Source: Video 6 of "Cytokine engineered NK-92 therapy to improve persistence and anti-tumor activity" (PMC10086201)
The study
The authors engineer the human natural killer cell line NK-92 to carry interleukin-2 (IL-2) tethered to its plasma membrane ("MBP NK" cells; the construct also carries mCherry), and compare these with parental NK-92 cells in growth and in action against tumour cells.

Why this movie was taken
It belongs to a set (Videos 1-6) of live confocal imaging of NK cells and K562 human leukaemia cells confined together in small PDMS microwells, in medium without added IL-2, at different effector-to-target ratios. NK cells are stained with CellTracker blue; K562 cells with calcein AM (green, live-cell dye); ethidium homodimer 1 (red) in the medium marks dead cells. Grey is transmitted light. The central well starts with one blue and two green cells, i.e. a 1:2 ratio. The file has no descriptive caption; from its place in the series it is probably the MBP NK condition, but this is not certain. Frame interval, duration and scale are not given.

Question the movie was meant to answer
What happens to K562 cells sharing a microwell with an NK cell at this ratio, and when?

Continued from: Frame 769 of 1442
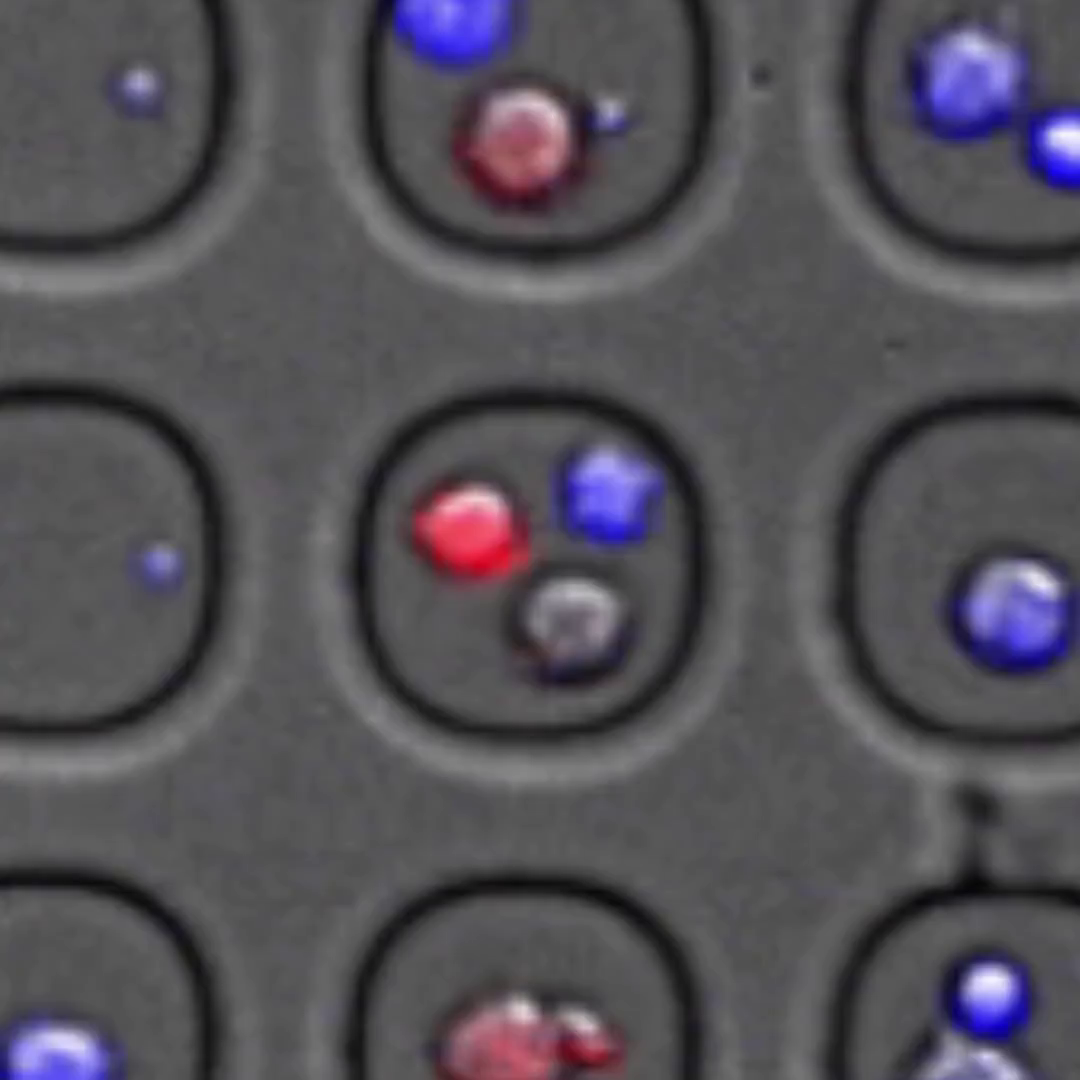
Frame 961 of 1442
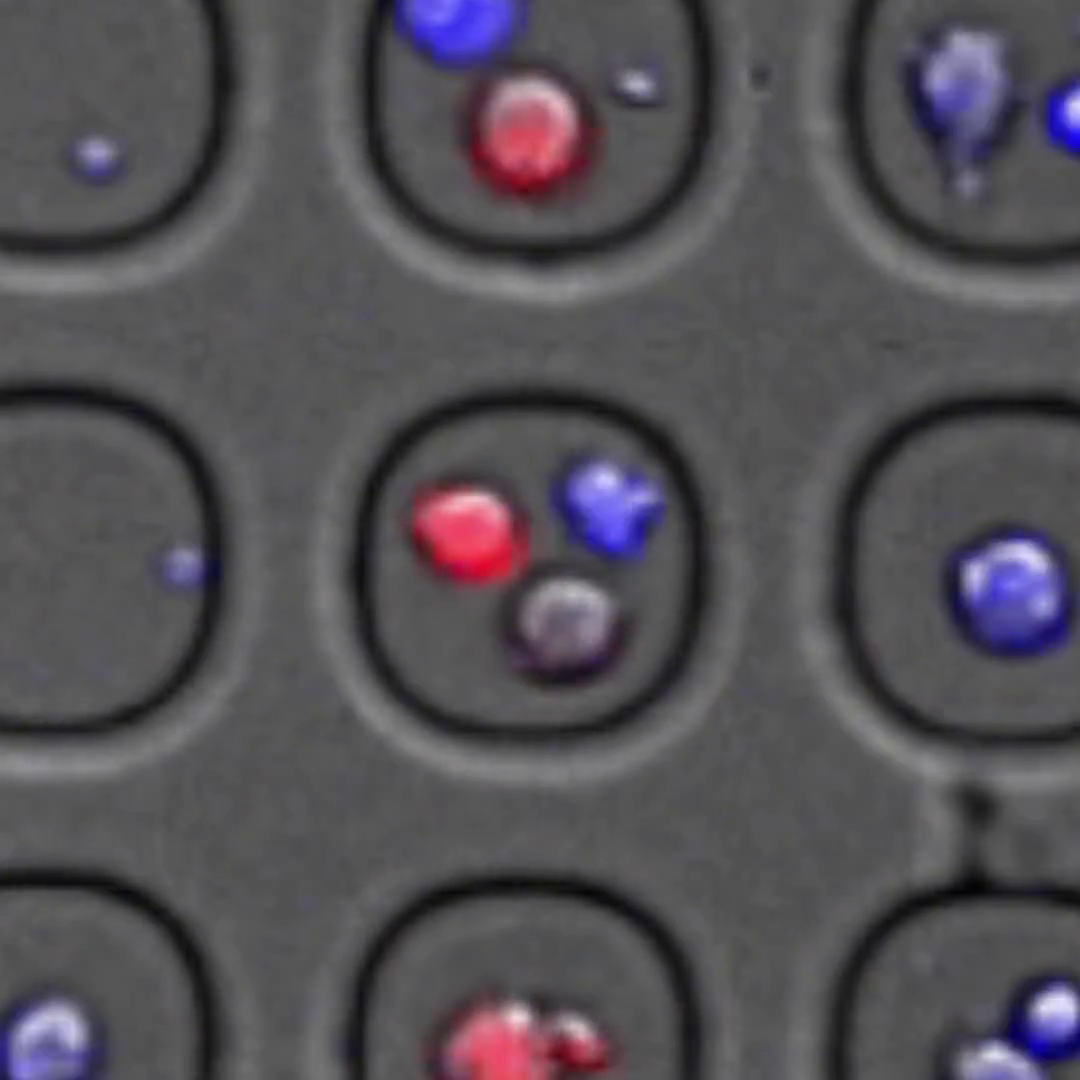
The larger K562 cell is slowly taking up ethidium, strengthening the case that it is dead. Its empty body gains only a faint stain, mostly in the interior and along the lower edge, and lags well behind its smaller neighbour at a similar time after calcein loss. Its membrane may leak through smaller openings, or its nucleic acid may be less accessible. It stays compact, and the smaller corpse keeps its strong stain.

The central NK cell remains alive-looking and motile: it turns from spiky to blocky, pushes a point toward the well wall, away from both corpses, then becomes lobed. This is probably actin-driven protrusion with no target left to engage.

Ethidium rises in the dead K562 cell above, and below the main body now outshines its side body. Diagonally above, an NK cell becomes ragged, dims in CellTracker, grows a trailing extension and separates from its neighbour. That could be a uropod or retraction fibre of a crawling cell, or early deterioration without IL-2; no ethidium marks it as dead.

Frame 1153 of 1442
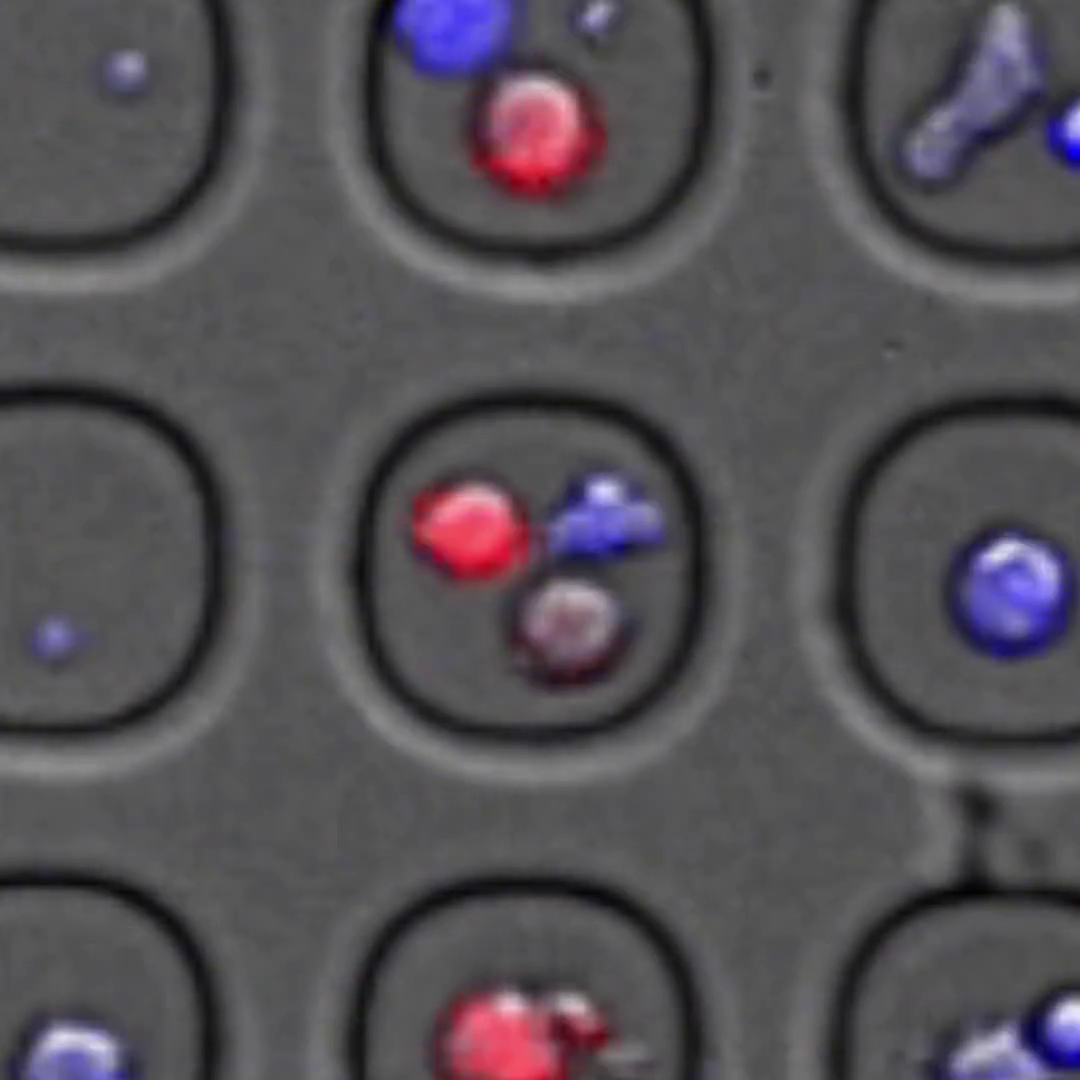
The central NK cell is still remodelling actively after both targets have died, but it is also losing CellTracker. It goes from spiky to blocky to tapered, then late in the interval broadens toward the smaller corpse and stretches into a flattened, lobed shape beside both bodies. Reversible protrusion and contraction fit a living actin cortex, and it still excludes ethidium. Its mean CellTracker signal falls by about a quarter while the NK cell in the adjacent well stays steady, so flattening, dye loss or early decline is more likely than bleaching. Reaching toward the corpse may be chance contact in a small well or probing of ligands left on dead cells; I see no stable synapse.

The larger K562 cell gains more ethidium but still lags far behind its neighbour, so dye entry or nucleic acid access remains limited. It stays compact, as does the smaller corpse, while stain also deepens in the dead K562 cell above.

Diagonally above, the NK cell's thin extension lengthens and thickens into a broad, round-ended arm. Cytoplasm has probably flowed into it, which argues against the retraction fibre I suggested and favours a crawling cell, though its weak CellTracker leaves its health uncertain.

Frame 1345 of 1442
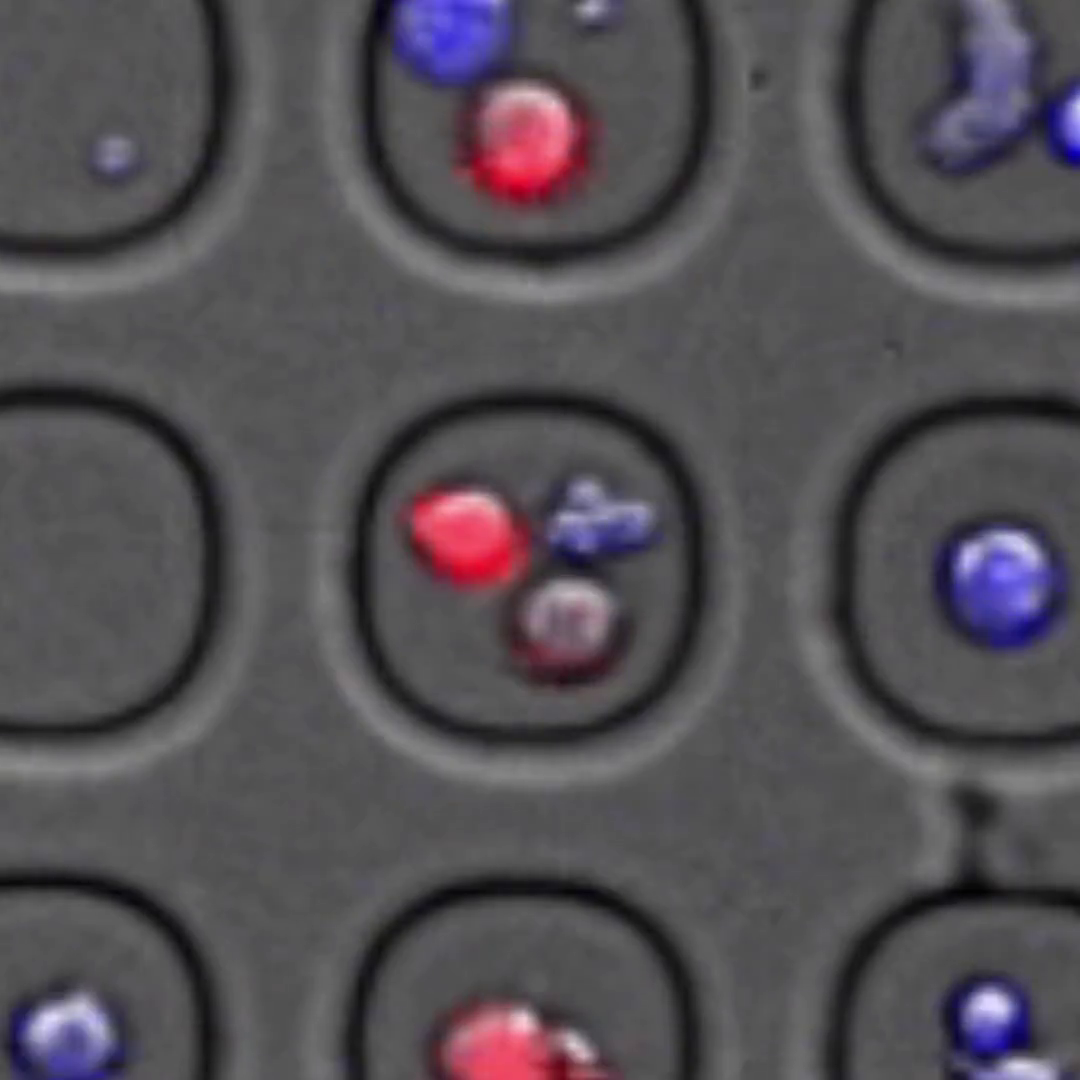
The central NK cell may now be deteriorating. It no longer rounds up between protrusions but stays broken into small knobs that shift position, and its CellTracker keeps fading, losing over a third of its mean brightness while the NK cell in the adjacent well stays bright and round, so general bleaching is unlikely to explain the loss. Persistent knobs with fading dye could mean apoptotic blebbing, perhaps from cytokine shortage or prolonged confinement. A thin, spread cell would also look dimmer, however, and the adjacent NK cell itself dimmed by half early on and recovered while staying round, so brightness alone is a poor guide to health. The central cell still excludes ethidium, so death is not established.

Ethidium in the larger K562 cell has levelled off at a low value, so limited nucleic acid access, or loss of nucleic acid, now seems as likely as slow dye entry. The smaller corpse stays strongly stained and becomes more pointed, without breaking up.

Diagonally above, the dim NK cell bends its broad arm toward its neighbour, so it still deforms despite weak CellTracker. The NK cell beside the dead K562 cell above stays rounded and bright, so NK condition varies between wells.

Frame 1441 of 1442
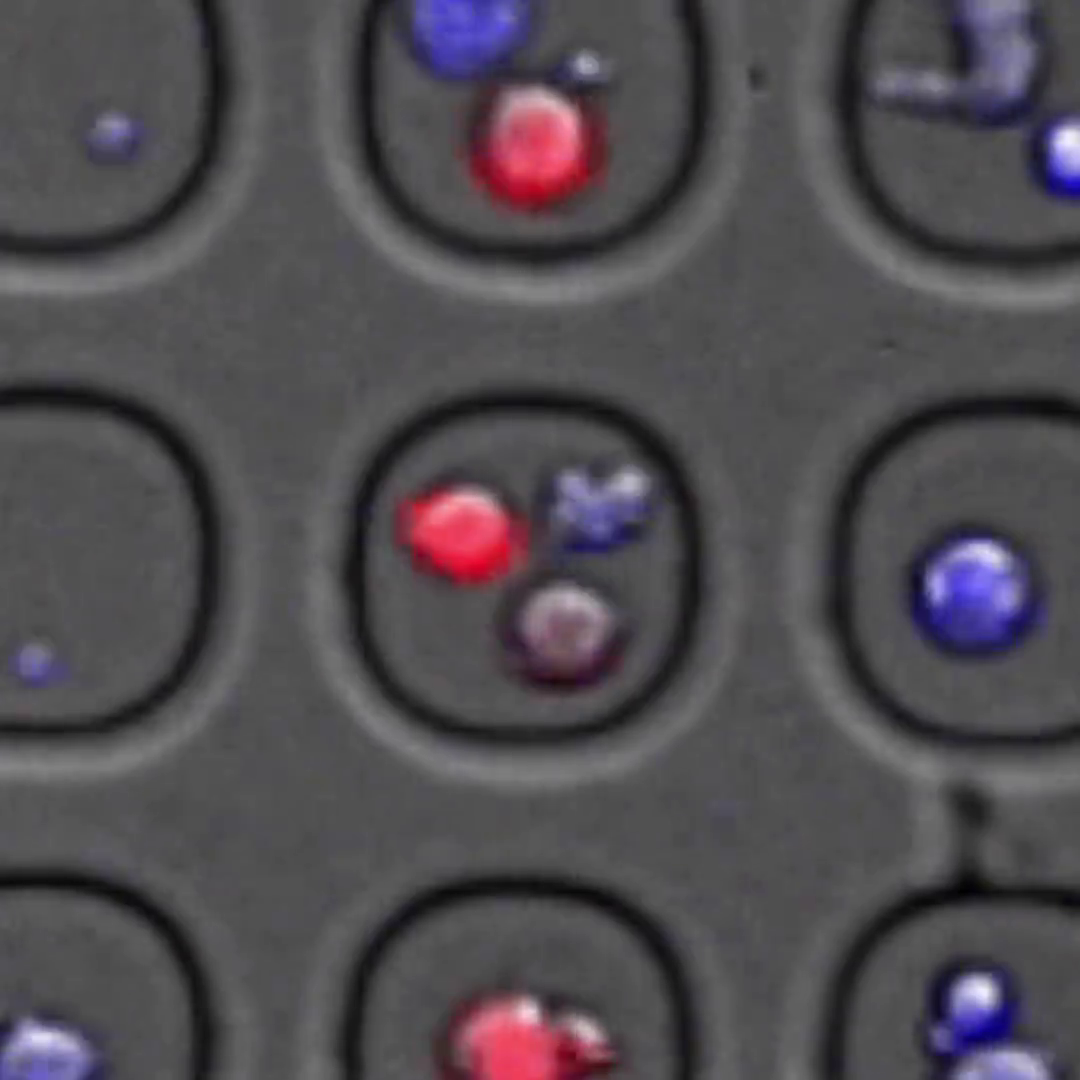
The central NK cell ends the movie still able to change its whole shape and still excluding ethidium, after both K562 cells have died. Its knobs merge into a broad-based, pointed form, then a compact block, and finally a two-lobed body tilted away from the corpses. This coordinated reshaping favours living actin-driven movement and weakens my suggestion of apoptotic blebbing, though its low CellTracker and persistent knobs still leave its health uncertain.

Diagonally above, the dim NK cell withdraws its broad arm and sends out a thin, straight process that lengthens and swings away from its neighbour, probably exploratory protrusion or a trailing fibre.

Ethidium stays strong in the smaller corpse and low in the larger one, with no breakup of either. At this 1:2 ratio both targets therefore died one after the other, each blebbing before abrupt calcein loss. Serial killing by one NK cell is plausible, but no firm synapse was seen, and the K562 death without a visible NK cell leaves cause unproven.

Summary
One NK-92 cell shared a well with two K562 leukaemia cells, and both targets died in turn. In other work, NK cells deliver perforin and granzymes across a synapse, and a surviving killer can strike again (PMC1828617). Here the NK cell reshaped and stayed within about a fifth of its own diameter of the smaller target up to frame 265, without a visible stable synapse; it never pressed against the larger one before that cell failed. The smaller target had a calcein-filled bulge by frame 193, probably a bleb, and the larger one had its own by frame 241. The smaller cell lost all calcein between frames 265 and 289, and ethidium then built up over hundreds of frames. The larger cell stayed sealed until frame 697, was empty at 721, and stained only weakly. Bulging, sudden leakage and slow nucleic acid staining in compact bodies suit granzyme-triggered apoptosis ending in secondary necrosis, but a gasdermin-type ballooning death or other lytic routes are possible. The NK cell was still reshaping and excluding ethidium at frame 1441, though its CellTracker had dimmed. The movie holds only 61 separate images, each shown for 24 frames, so every event is timed to one imaging step; the real interval is unknown.

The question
Both K562 cells died at this 1:2 ratio: the smaller between frames 265 and 289, the larger between 697 and 721. The movie answers what happened and when clearly in frame numbers, but why only partly. Frames 145, 433, 769 and 1441 show both targets alive, one dead, the second emptied, and both ethidium-positive. In the well above, an NK cell stayed close beside its target for many images before that target died (505 to 529), which favours NK attack. Against it, the K562 cell below died (553 to 577) with no NK cell in its cropped view, after a body at its edge had begun to take up ethidium. In companion Video 5 one K562 cell with no NK cell in view also bulged and died, while another stayed alive to the end. In other work, cells in PDMS wells could die with calcein leakage when simply kept there (PMC2980494). In Video 3, another well with one NK cell and two K562 cells, both targets kept calcein to the end; if those are parental NK cells, as the order suggests, the contrast fits stronger killing here, but one well each proves little. NK identity stays unsettled: the NK cells show no more red signal here than in Videos 1-5, so mCherry cannot identify them.

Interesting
First, the targets stayed sealed for very different times after bulging, about 3 to 4 images for the smaller and about 20 for the larger. This could reflect granzyme dose, or gasdermin E pores hastening rupture. The difference is clear; the mechanism is a guess. A granzyme B or caspase reporter, annexin V, and gasdermin E knockout in K562 would test it.

Second, the larger corpse ended with only about a seventh of the smaller one's ethidium signal, while the other K562 corpses in this movie became bright. The central corpse in Video 5 also stayed faint beside brighter ones, so this is not a single oddity. Small membrane openings, degraded DNA or chromatin lying out of focus could explain it. I am confident of the difference, not the cause. Late detergent permeabilisation, a DNA stain, TUNEL and z-stacks would separate them.

Third, CellTracker proved a poor guide to NK health. The central and one diagonal NK cell faded to less than half their starting brightness and became irregular. Yet the adjacent NK cell also lost half its signal by frame 97, stayed round and recovered most of it. Spreading, height or focus could therefore explain much of the change, and cytokine stress is only one option. Annexin V, z-stacks and phospho-STAT5 staining of fixed cells, with and without added IL-2, would help.

